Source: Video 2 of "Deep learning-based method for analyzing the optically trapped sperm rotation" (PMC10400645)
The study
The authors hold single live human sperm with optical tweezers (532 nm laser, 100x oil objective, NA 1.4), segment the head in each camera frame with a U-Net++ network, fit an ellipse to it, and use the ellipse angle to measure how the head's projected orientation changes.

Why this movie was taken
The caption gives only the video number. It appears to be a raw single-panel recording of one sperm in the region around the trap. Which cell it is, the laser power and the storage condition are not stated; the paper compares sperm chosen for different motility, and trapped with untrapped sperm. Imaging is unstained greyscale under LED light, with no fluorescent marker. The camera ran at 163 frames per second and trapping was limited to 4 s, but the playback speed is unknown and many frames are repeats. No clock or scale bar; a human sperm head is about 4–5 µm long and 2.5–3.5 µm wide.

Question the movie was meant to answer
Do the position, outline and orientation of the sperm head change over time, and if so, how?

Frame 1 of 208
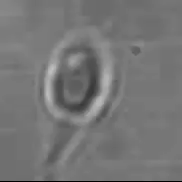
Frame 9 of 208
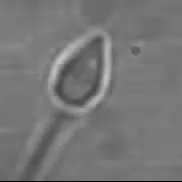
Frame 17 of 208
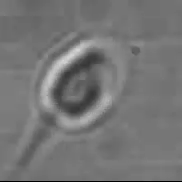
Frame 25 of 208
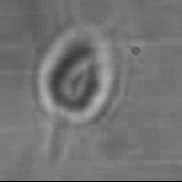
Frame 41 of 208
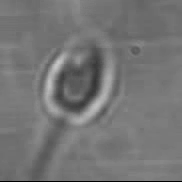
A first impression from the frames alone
The head never appears edge-on, which argues against full rolling. Seen: even the narrowest outlines (73-80, 161-168) remain more than half as wide as long, including the rim. No image shows the thin profile expected of a flattened head from the side. Inference: if each repeated cycle contained a uniform half or full roll sampled at five phases, at least one image per cycle should fall within roughly 20 degrees of edge-on. None does, so rocking through a limited angle, or pitch with little roll, fits better. Established: discs such as red cells tend to stand edge-on along a tweezers beam. A strongly trapped, flat sperm head might do the same, so a weak trap or coverslip contact is possible. The notes leave rocking versus full rotation open.

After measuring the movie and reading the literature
Trapped sperm head is never seen edge-on
In all 26 real pictures of one laser-held human sperm the flat head is seen from a fairly broad side, while some free sperm in the same recording look thin and glinting, so this head may be rocking rather than rolling all the way round, although too few pictures were kept to be sure.

A human sperm head is a flattened paddle. If it turns fully about its long axis, a camera looking down should sometimes see its thin edge. The first reader noticed that this laser-held head never looks thin and inferred rocking, not rolling. The tests that would decide this, the full 163 fps series and a laser-off record of the same cell, are not available, so what follows is an inference from one cell.

The observation holds: 0 of 26 distinct pictures are edge-on. In the authors' own segmentation the head is 0.70-0.84 as wide as long, and its narrowest view is 0.80 of its broadest. Raw rim distances agree: the middle of the head changes from 51 to 64.5 pixels, the tip from 31 to 53. The teardrops are mainly a narrowing of the tip.

Would an edge-on head be recognised? Yes. In Video 1, measured alike, 20 of 90 detections of free objects were narrower than 36 pixels and by eye about 20 are real heads seen thin or glinting, against none of 14 accepted pictures of the trapped head, whose minimum was 41.8. One free head goes from 28 to 47 pixels. The control is imperfect: some detections are not heads, the free heads may lie at other depths, and many free heads also look broad.

A flat-ellipsoid model limits roll to about 41-52 degrees from the broadest view if thickness is 0.4-0.5 of width. A uniform roll caught at five even phases should have given 24-29 pixels at least once; 35.9 was the narrowest. I prefer limited rocking with pitch, about 60%.

Evidence against: if thickness is 0.7 of width, the model predicts 34-35 pixels, nearly what is seen, and the paper itself speaks of a 'sideways position' near a figure showing one teardrop. The five-picture repeat is weak in the first half, 0.19 against 0.58 in the second. Picture spacing is unknown, so sampling locked to a fast roll is possible.

Cause is untested. The idea that the trap is weak is not supported: theory predicts that the longest axis lines up with the beam, not that the head stands on edge, and about 120 mW is stated to reach the sperm at the standard setting.

The source paper, all figures and supplements opened, plots only in-plane angle. The nearest paper, PMC9790903, reports full rolling at about 8 Hz in most trapped human sperm and swinging in some that stop. What is left as new is a measured outline limit in one more cell.

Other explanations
1. Full rolling missed by sampling or by unequal dwell (fast flips between faces), about 22%. For: full rolling at about 8 Hz is the published norm for horizontally trapped human sperm; only 26 images survive and their spacing is unknown, so a roll locked to the sampling would be caught in the same poses. Against: a uniform roll spread over five phases cannot miss edge-on; identically sampled free heads do show thin views.
2. Thick head, so the teardrops already are near side views, about 18%. For: the text describes a head in a 'sideways position' next to Fig. 2c, which includes the frame 9 teardrop; at thickness/width 0.7 the roll limit rises to 61-74 degrees for halos of 4-12 px and the five-phase prediction to 34-35 px. Against: a free head measured 28 px with a visible narrow profile, though it is another cell.
3. Halo or masks hide the narrowing: rejected as sole cause, raw rim distances agree.
4. Weak trap or coverslip contact (a cause, not a rival pose): untested. About 120 mW is stated at the sperm for the standard 400 mW setting. Theory cited for trapped sperm predicts the longest axis along the beam, so lack of edge-on standing does not show a weak trap.

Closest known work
Nearest: PMC9790903 (opened). Optically trapped human sperm usually roll fully (8.3 Hz when horizontal), but some pause or stop and show 'swinging-like movement', which the authors link to tail contact with the chamber. Same: trapped human sperm swinging without obvious rolling. Differs: 1064 nm trap, no outline widths; stopped cells were commoner at greater trap heights. Left as new: only a measured limit on the head's profile in one 532 nm-trapped cell. It cites Schiffer 2020 (full rolls at 4-8 Hz in a trap; not opened).
PMC10729817 (passages opened): free human sperm roll in a conserved direction, inclination makes bright regions in the head, and spinning translucent heads can look as if they oscillate. Differs: untrapped.
PMC3926395 (passages opened): trapped human sperm rotate, cut-off 5.6 Hz; no profile analysis in the passages read.
PMC4354980 (abstract only): free mouse sperm include non-rolling cells.

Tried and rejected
Dark-to-bright edge contour: jumped into bright notches, dropped for masks and rim distances. Image timing from Fig. 2c: angles 14, 27, 19, 46 match images 1, 2, 4 and 7, labelled 0, 100, 200, 300 ms, which fits no even spacing. Free-cell tracking gave only 3 tracks of 5 points, too few for roll rates. Mirror matching did not separate rocking from flipping; best mirror matches reached 0.6 but were never clearly better than direct ones, and mirrored shading is expected from both. No p value was used because images are not independent. Free detections (90) are images, not cells, and include some non-heads.

